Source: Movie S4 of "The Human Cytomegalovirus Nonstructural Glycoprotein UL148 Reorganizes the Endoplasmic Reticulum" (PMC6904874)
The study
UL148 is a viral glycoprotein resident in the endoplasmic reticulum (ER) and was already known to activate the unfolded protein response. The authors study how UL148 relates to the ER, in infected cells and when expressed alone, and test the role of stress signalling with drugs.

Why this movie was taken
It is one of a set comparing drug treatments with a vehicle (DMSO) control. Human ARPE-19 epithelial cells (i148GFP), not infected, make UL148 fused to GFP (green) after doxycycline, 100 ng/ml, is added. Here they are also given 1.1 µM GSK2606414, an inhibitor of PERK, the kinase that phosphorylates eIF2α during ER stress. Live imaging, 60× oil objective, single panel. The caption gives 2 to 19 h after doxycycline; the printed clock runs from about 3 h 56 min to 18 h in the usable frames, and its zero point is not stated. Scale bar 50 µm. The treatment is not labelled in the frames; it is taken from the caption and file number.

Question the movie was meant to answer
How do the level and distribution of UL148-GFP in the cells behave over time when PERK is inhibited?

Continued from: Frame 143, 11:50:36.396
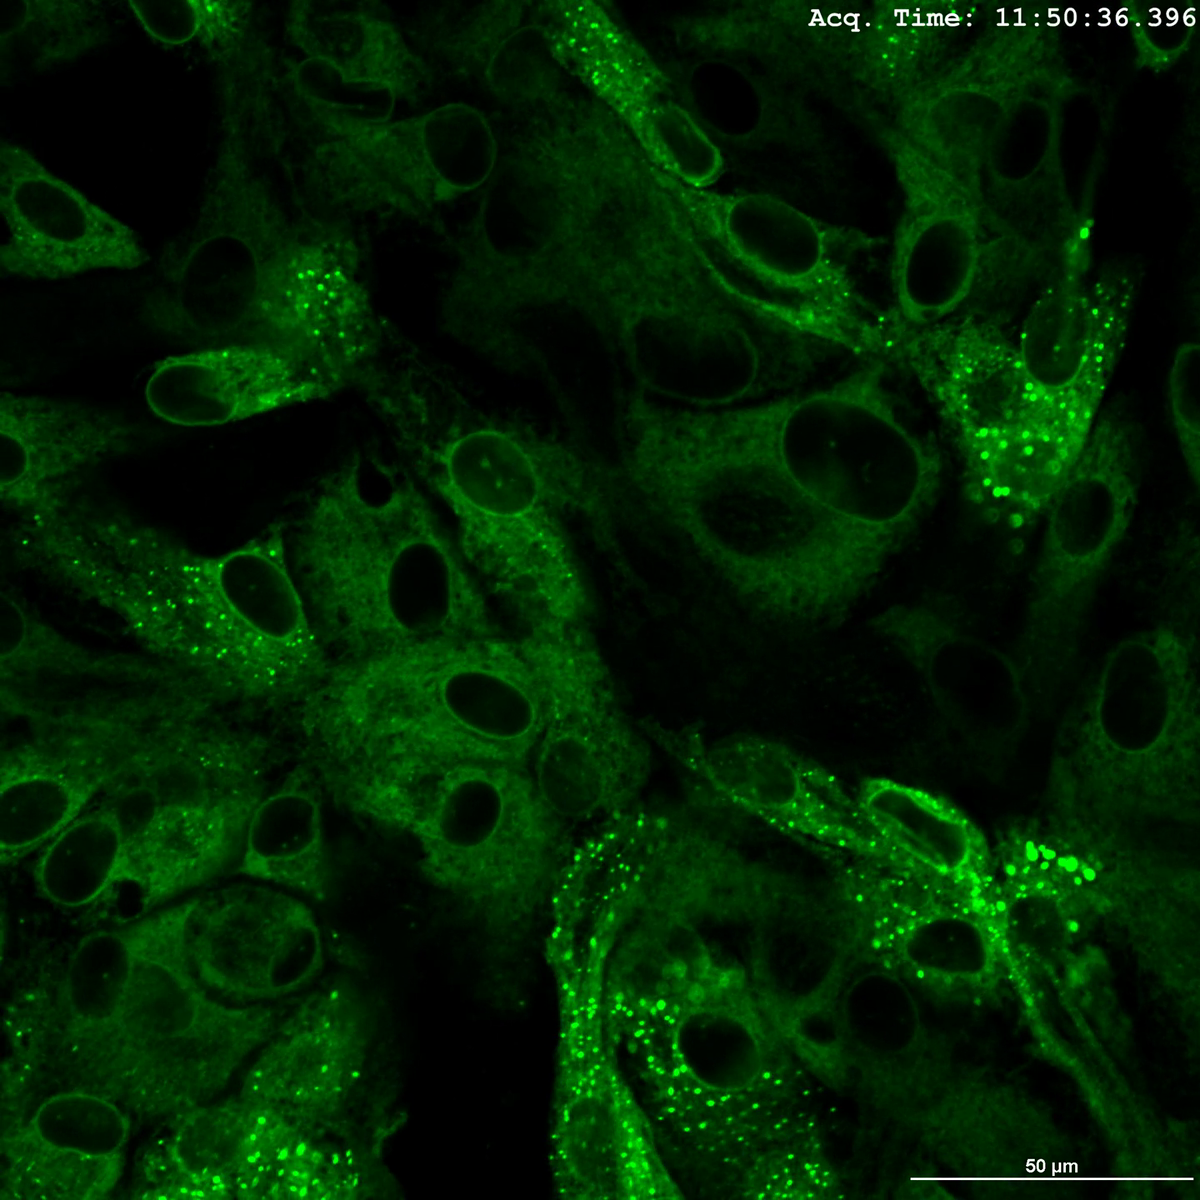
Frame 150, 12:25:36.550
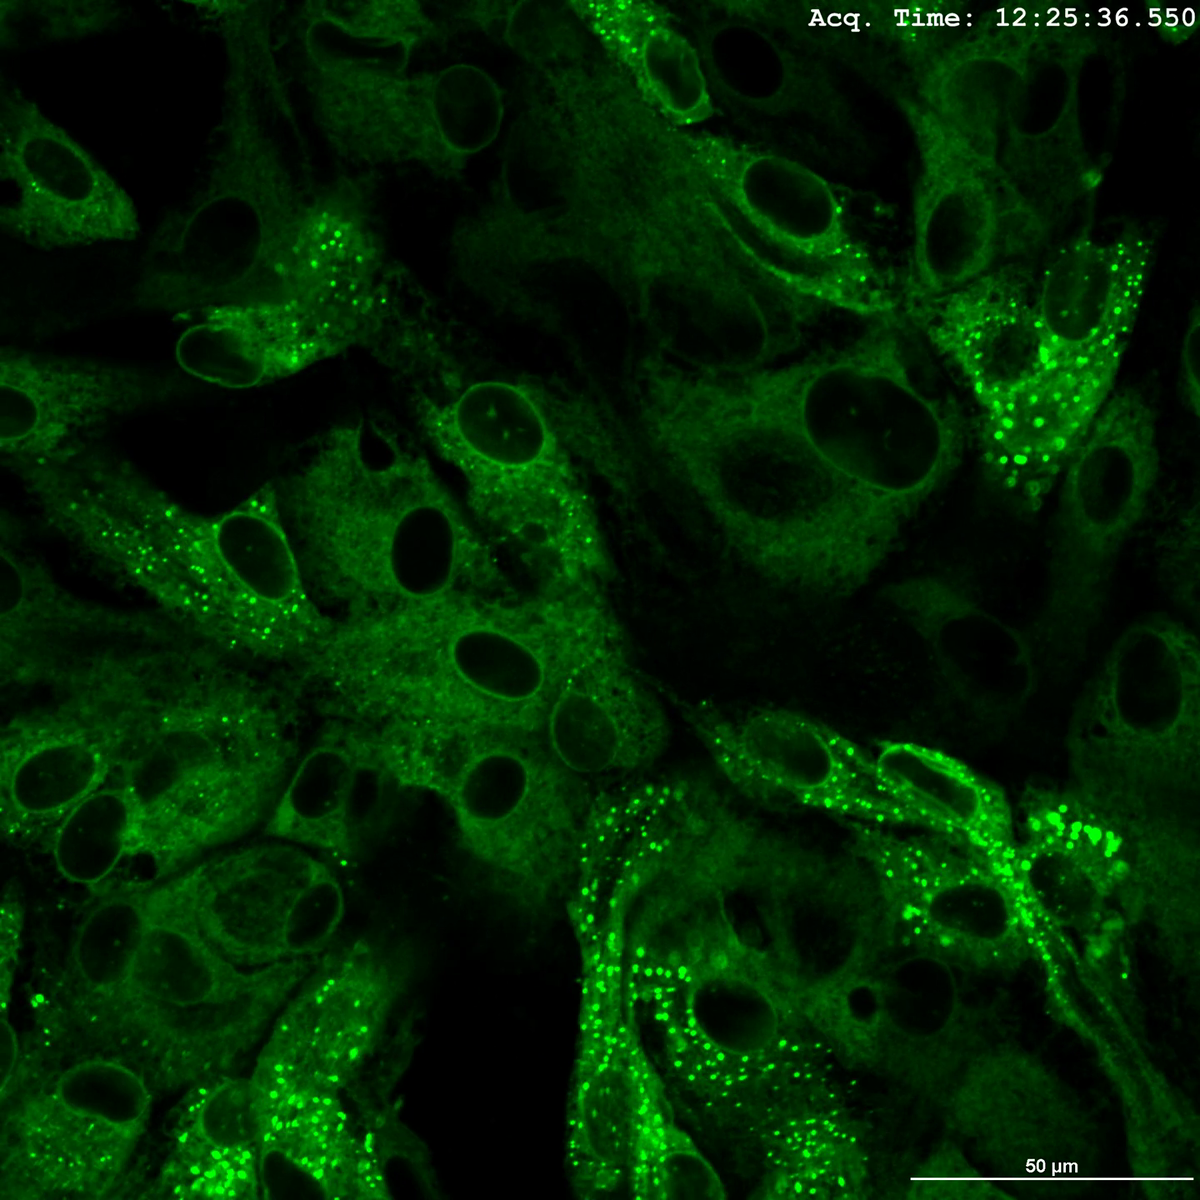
UL148 clustering advances only modestly over this half hour: existing deposits persist and recruitment continues slowly. In the elongated cell beside the narrow-nucleus cell, dots become sharper and more numerous, mostly after about 12:10, and the finely granular cell near the centre now shows distinct puncta along one flank of its cytoplasm. Both still have a continuous nuclear rim, again fitting assembly mainly in the peripheral ER. Central neighbours and the large-nucleus cell remain smooth.

In the multinucleate-looking cluster, round droplets now lie within a bright ER network, with fine dots still among them. That weakens my earlier suggestion that growing droplets were draining UL148 from the surrounding ER; the dimming was probably largely focus.

The long-punctate cell near the lower edge keeps a row of separate droplets beside its nucleus, and the large droplets by the narrow-nucleus cell also remain clustered without merging into one mass. Deposits are probably held apart by ER membranes or have limited fluidity, so coalescence is slow.

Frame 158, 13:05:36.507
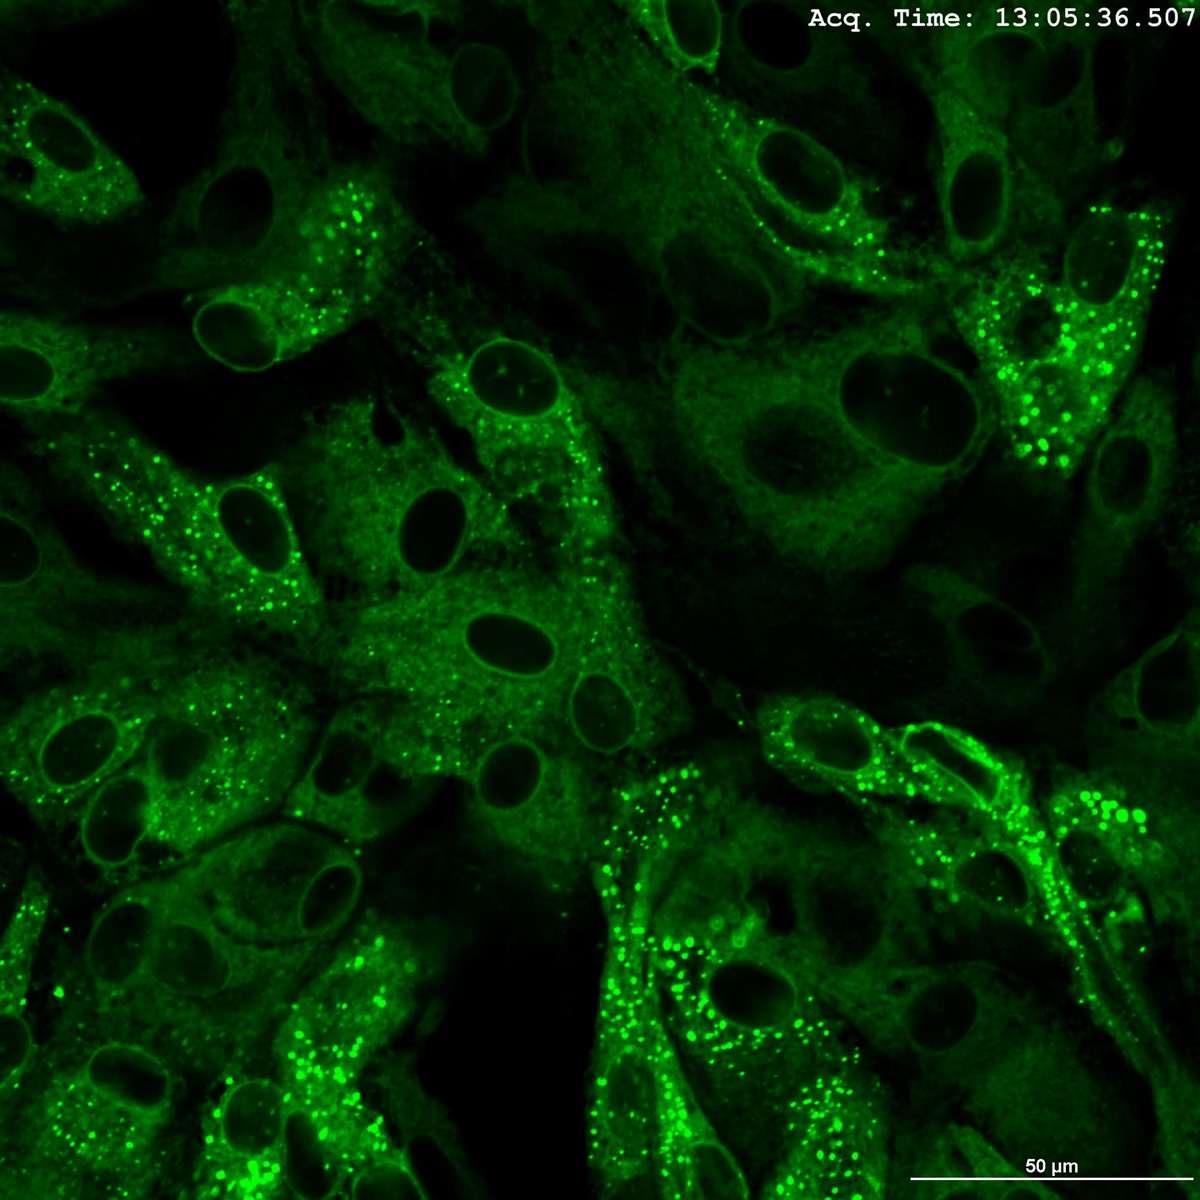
UL148 keeps moving into puncta, and recruitment now reaches the central cells that had stayed smooth. Fine dots stud the margins of their still-bright ER, and the neighbour just above them, finely granular earlier, carries more distinct puncta along its flank. The perinuclear expresser at mid-left goes from fine to coarser dots. The large-nucleus cell remains even, so cells still differ by hours in timing.

Where clustering began early, deposits mature slowly: the row beside the long-punctate cell's nucleus looks larger and rounder, as do the droplets next to the narrow-nucleus cell, but they stay separate. Rounding suggests the deposits can relax or are confined by membrane; focal drift also affects apparent size and probably explains the fading puncta just below the narrow-nucleus cell.

Dimmer bodies a few micrometres wide beside the long-punctate cell look hollow in some frames and solid in others five minutes apart, as at 12:55 and 13:00. A real membrane shell should not fill and empty that fast, so they are probably UL148 droplets lying above or below the plane of focus, their blur spread into rings.

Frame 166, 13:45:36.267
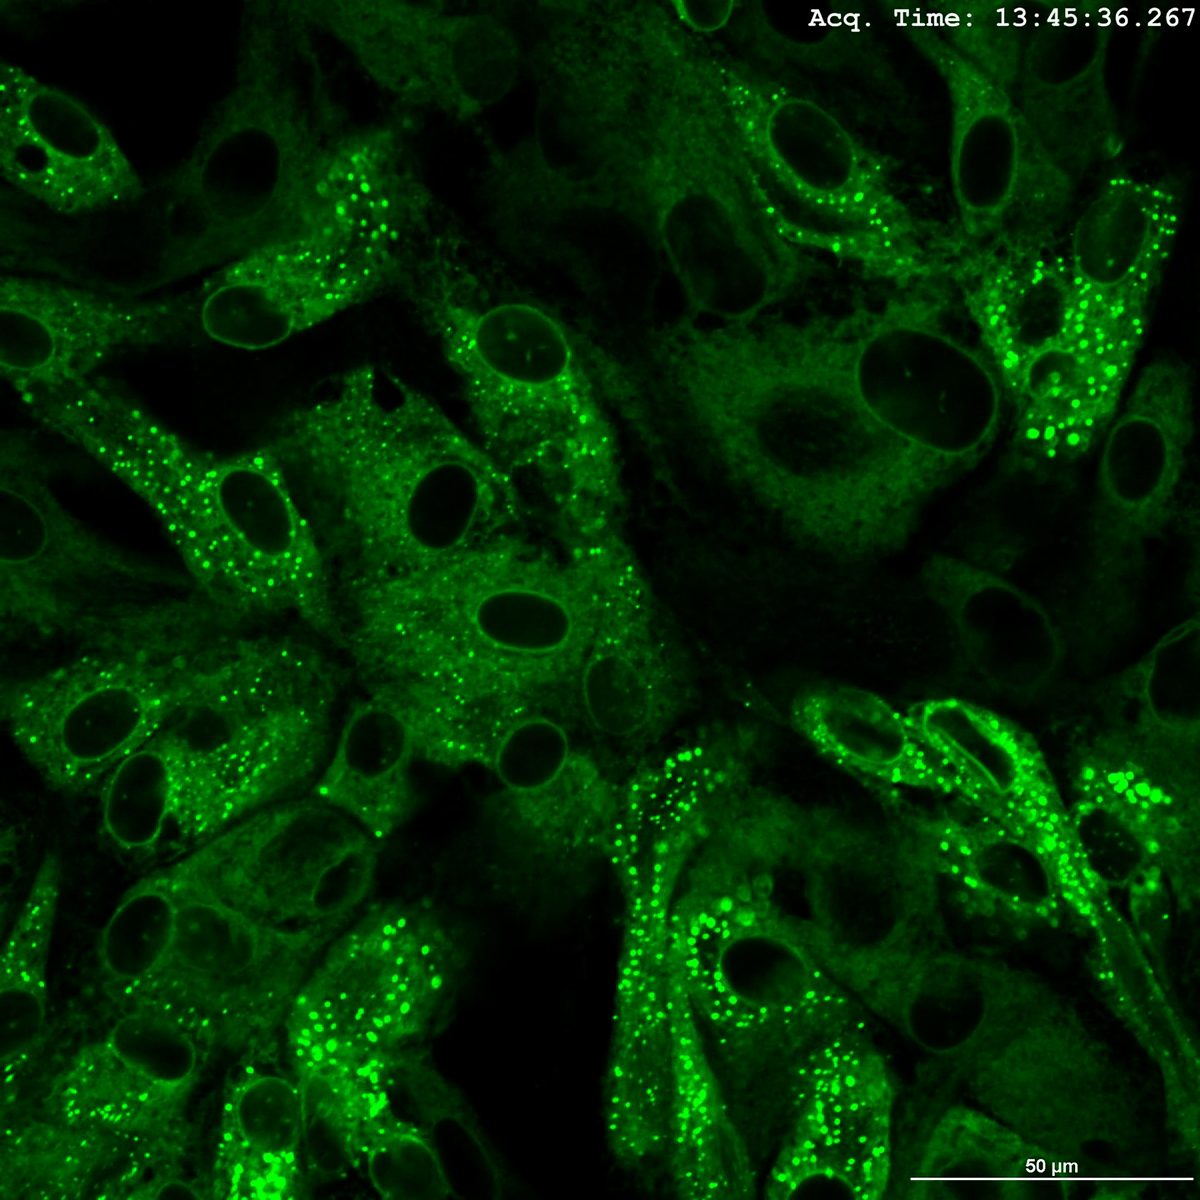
UL148 clustering now takes hold across the late-responding central cells: fine dots that had studded mainly their margins appear through much of the cytoplasm by 13:45, including around the nucleus of the upper one, where they roughly double in number. The ER between the dots is still bright and the nuclear rims are smooth, so most UL148 there probably remains in the network while many small deposits form at once. The large-nucleus cell still holds out, with an even ER.

Earlier responders add and enlarge deposits gradually. In the narrow-nucleus cell, the bright ER running into its process now resolves into discrete round puncta. Beside it, droplets once separate crowd into a lumpy group, perhaps touching or starting to merge, though overlap in depth could look the same. Puncta around the nucleus just below are prominent again, which supports focus, not loss, as the cause of their earlier fading.

Two of the hollow-looking bodies beside the long-punctate cell turn into solid, bright droplets about 2 µm wide by 13:30, while a neighbour still appears as a ring. They are therefore droplets moving through focus, and this cell's deposits extend well beyond a single optical section.

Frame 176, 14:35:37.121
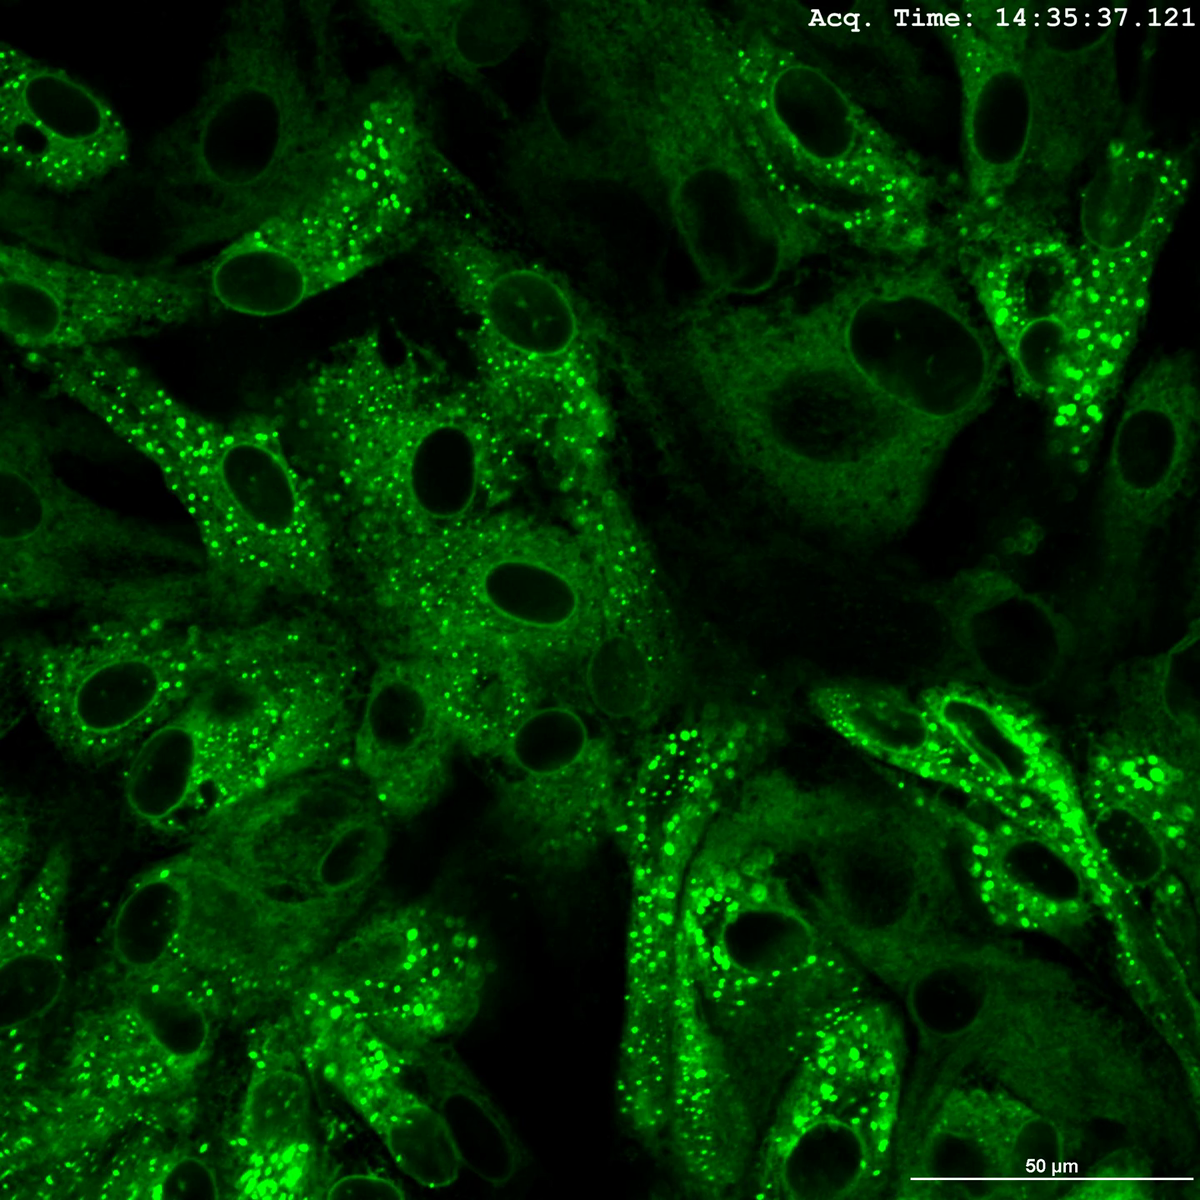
The late-responding central cells move from nucleating UL148 clusters to growing them: their faint dots become sharp, bright puncta across most of the cytoplasm. The change is gradual, clear by about 14:10 and stronger by 14:35. The ER between puncta stays bright and the nuclear rims smooth, so the deposits probably grow from a well-supplied ER pool, and continuing synthesis could replace what they take up. The paired-nucleus cells also add and brighten dots.

In early responders, droplets coarsen slowly. Those at the tapering lower end of the multinucleate-looking cluster reach about 2 µm, and those around the nucleus just below the narrow-nucleus cell look fuller. The neighbouring lumpy group has not become one mass, which weakens my suggestion of merging and favours overlap or contact.

The large-nucleus cell remains even. Just below it, overlapping small rings become clearer in a very dim area. They resemble the hollow-looking bodies beside the long-punctate cell, so they are probably UL148 droplets out of focus, perhaps in a thin process from the neighbouring cluster, rather than vacuoles.

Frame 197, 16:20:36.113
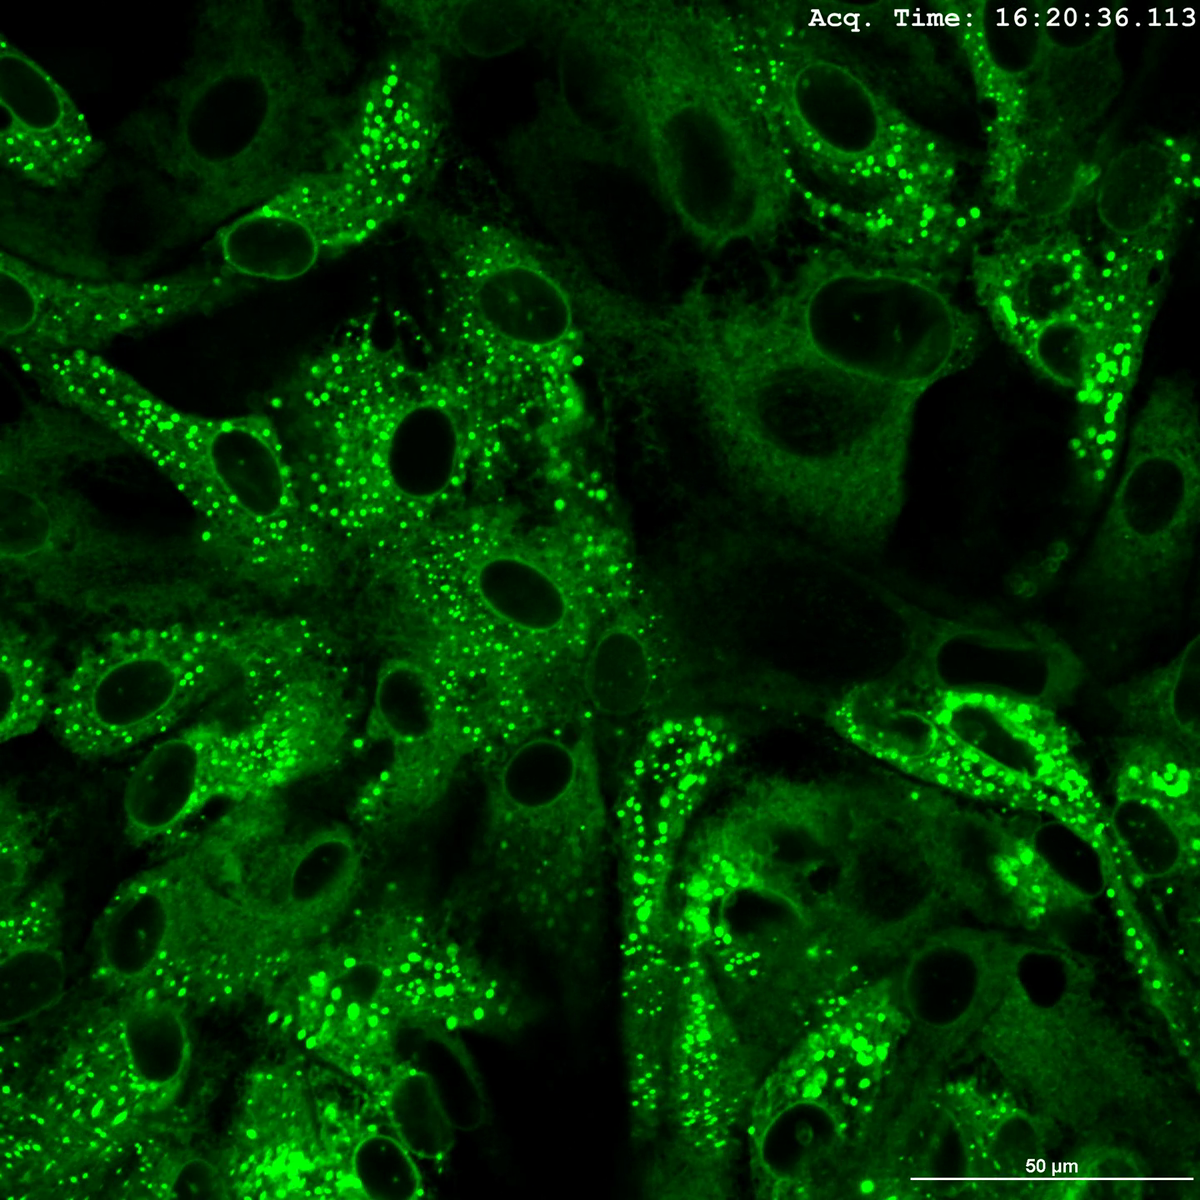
The late-responding central cells now coarsen their UL148 deposits, as the early responders did hours before. In the upper one, fine dots give way gradually to fewer, larger, rounder puncta, clearest from about 15:45, and the ER between them looks slightly dimmer. Growing deposits may be drawing UL148 from the network faster than synthesis refills it, or small ones may be fusing; some dimming could be focus. The lower cell lags, with smaller dots in a brighter ER.

Across the field, the rise in UL148-GFP slows from about 15:00 to roughly half its earlier rate, so synthesis and loss are coming closer to balance; partial saturation of the brightest deposits exaggerates this.

Just below the narrow-nucleus cell, deposits that ringed the nucleus are confined to one side by about 15:30 and stay there. The cell has probably rearranged its ER and cytoplasm, perhaps under pressure from its neighbours, though a tilted nucleus in this optical section could look similar. The narrow-nucleus cell itself packs coarse droplets around its nucleus, yet they remain individually visible.

The large-nucleus cell still holds UL148 almost evenly, with only a few first specks beside its nucleus, so PERK inhibition does not impose one timetable. Continued coarsening shows that deposits can grow with the drug present.

